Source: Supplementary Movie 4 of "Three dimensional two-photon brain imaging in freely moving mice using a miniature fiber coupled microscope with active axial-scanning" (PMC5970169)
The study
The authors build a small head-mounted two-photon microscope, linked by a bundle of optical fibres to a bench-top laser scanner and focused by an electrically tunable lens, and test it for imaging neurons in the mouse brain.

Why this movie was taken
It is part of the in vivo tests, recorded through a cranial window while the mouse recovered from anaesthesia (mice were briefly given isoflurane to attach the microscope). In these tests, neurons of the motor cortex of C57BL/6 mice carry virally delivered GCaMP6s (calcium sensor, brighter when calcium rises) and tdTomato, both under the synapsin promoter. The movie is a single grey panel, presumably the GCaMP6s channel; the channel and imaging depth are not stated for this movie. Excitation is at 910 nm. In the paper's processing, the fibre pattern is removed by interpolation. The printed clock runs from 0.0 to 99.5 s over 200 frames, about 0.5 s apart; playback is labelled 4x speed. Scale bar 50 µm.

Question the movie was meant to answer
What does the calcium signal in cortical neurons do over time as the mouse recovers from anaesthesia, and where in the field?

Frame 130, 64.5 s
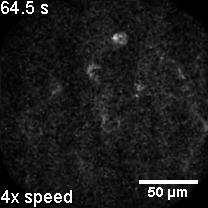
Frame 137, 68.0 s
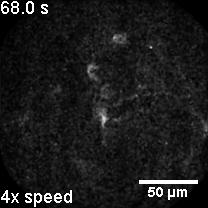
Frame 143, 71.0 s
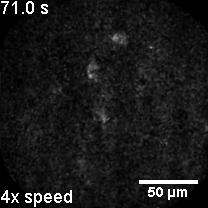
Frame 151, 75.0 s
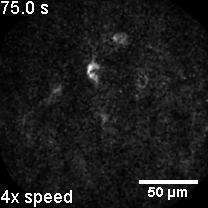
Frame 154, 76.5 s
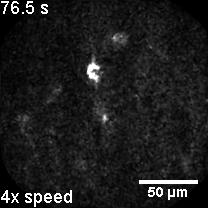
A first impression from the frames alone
The same compact structure lights with its branches in one event and almost alone in another. Seen: at 68.0 s the compact body is bright and fine processes leave it in at least three directions. At 76.5 s it is again a sharp bright spot, but those branches are not evident. The second event coincides with the ring soma's largest burst, while the first does not. Known: dendritic calcium can be local and branch-specific, or can follow spikes that spread back from the soma. Inference: two modes of activation of one structure are possible, one local with its branches and one linked to the ring soma's firing. The ring soma's lower process points roughly toward the spot, but no continuous link is visible. A depth change that drops the branches out of focus would look similar.

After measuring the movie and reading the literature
One bright spot, two different calcium flashes
In a waking mouse's cortex, one small spot flashed twice with almost equal brightness, first together with fine side branches and then with a nearby active nerve cell; overlapping parts of two cells are the likeliest cause, but this is untested.

Two things could not be tested: which cell the spot belongs to, since this movie has no structural channel or depth stack, and whether the pattern repeats, since the spot flashed only twice in 200 frames and the other three movies are not neuronal time series.

What is seen: as a mouse wakes from isoflurane, a spot about 40 µm from a ring-shaped neuron flashes twice. At 67-68.5 s it rises 62 grey levels with two branches on its right. At 76-78 s it rises 60, but those branches reach only about a quarter of their earlier strength (19.5 to 4.8; quiet SD 1.2). They are dim, not silent, and a faint lower process does not change, so two of three processes dimmed. The ring neuron rises 10 in the first flash and 111 in the second.

Two details change the first reading. Subtracting the resting image shows a narrow link from the ring neuron to the spot in the second flash, in one of one large bursts. Halo would spread in every direction; this does not. The spot follows the soma by about 0.8 s, approximate because adjacent frames share noise. The first flash is also not isolated: a dendrite on the right starts about 2 s earlier and another soma lights at 68 s. Neither joins the second flash, though a structure at the left rises around both.

What is inferred: overlap of two cells' parts, about 50%. Depth blur is about 10 µm, and the lit area is larger in the first flash. Several results count against it. The peaks coincide, brightness nearly matches, and the compact shape of the second flash was already present at 64.5-66 s while the ring neuron was near rest. One dendrite with two modes stays at about 27%. A small depth shift is about 13%: the upper soma keeps its shape, but background texture falls below its quiet range. A smaller ring burst at 40 s gave no clear spot flash.

The paper says only that activity gradually builds up during recovery. Its Fig. 7 shows another session; Supplementary Fig. 2, which covers this recording, was not available. The nearest paper opened traced motor-cortex dendrites and found soma-independent events real but rare. What remains new is one pair of flashes in one untraced structure: real, but no evidence of a new dendritic behaviour.

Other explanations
1. One dendrite of the ring neuron, activated locally with branches at 68 s and by the soma's burst at 76 s (about 27%). FOR: same peak, link in event 2, residual branch signal, unchanged lower process, compact footprint shared by 64.5-66 s and event 2. AGAINST: soma-independent events are rare in traced motor-cortex neurons (PMC6821494); a strong somatic burst should reach proximal branches; event 1 has other partners on the right.
2. Small depth shift dropping the branches out of focus (about 13%). FOR: background texture falls below its null in both flashes, more in event 2; the authors bound axial motion only to under 10 µm. AGAINST: upper-soma shape and spot brightness kept; a shift does not explain the ring's burst. Neural activity may itself lower the texture score.
3. Spot wholly on another cell, co-active with the ring by chance or network drive (about 9%). FOR: only one joint event; at the smaller ring peak (frame 81) the spot rises about 10, below 5 SD, while the upper soma bursts too; at two sub-threshold ring rises (frames 141, 147) the spot was falling. AGAINST: link and lag.
4. Halo or fibre cross-talk from the ring (about 1%). AGAINST: one narrow direction only, and no link at frames 151-152 with the ring already bright.

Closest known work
NEAREST: PMC6821494 (opened in part): soma plus up to 300 µm of dendrite in motor cortex, layers 2/3 and 5. Same: dendrite activity with and without soma activity; independent events rare. Differs: traced cells, 15 Hz, micrometre resolution, awake task. Left as new here: only one example, an untraced spot during recovery from isoflurane.
PMC6974354 (opened in part): layer 5 in V1; about 3% of tuft transients branch-specific; at least 40% of somatic events attenuate toward the tuft. Same: weakening with distance. Differs: known cells, apical tuft, awake.
PMC5823956 FISSA (opened in part): overlapping and out-of-focus cells contaminate a region's trace. Same: the mechanism favoured here. Differs: somatic regions, software paper.
PMC8815790 (abstract only): false transients from neighbouring sources.
PMC12318034 (abstract only): later head-mounted two-photon microscope resolving dendritic transients.
PMC4830828 (abstract only): high isoflurane synchronises local cortical networks.

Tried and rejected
Rejected: lateral drift, frozen frames, ring halo, clipping of the spot (0 clipped pixels in its box), and the lower soma (x109,y127) as the source: spot core only +2.6 during its burst, though it rises +8.5 in event 2.
Tests that came out against or undecided: background texture does not support constant focus; ring-spot coupling in frames 3-126 is r=0.28 (shift p=0.03) but ring-upper soma is 0.50, so no specific link is shown; the smaller ring peak at frame 81 gave no 5-SD spot peak; link contrast just after the burst (frames 158-163) is only 4.8 on the line; the compact footprint at 64.5-66 s came without ring firing.

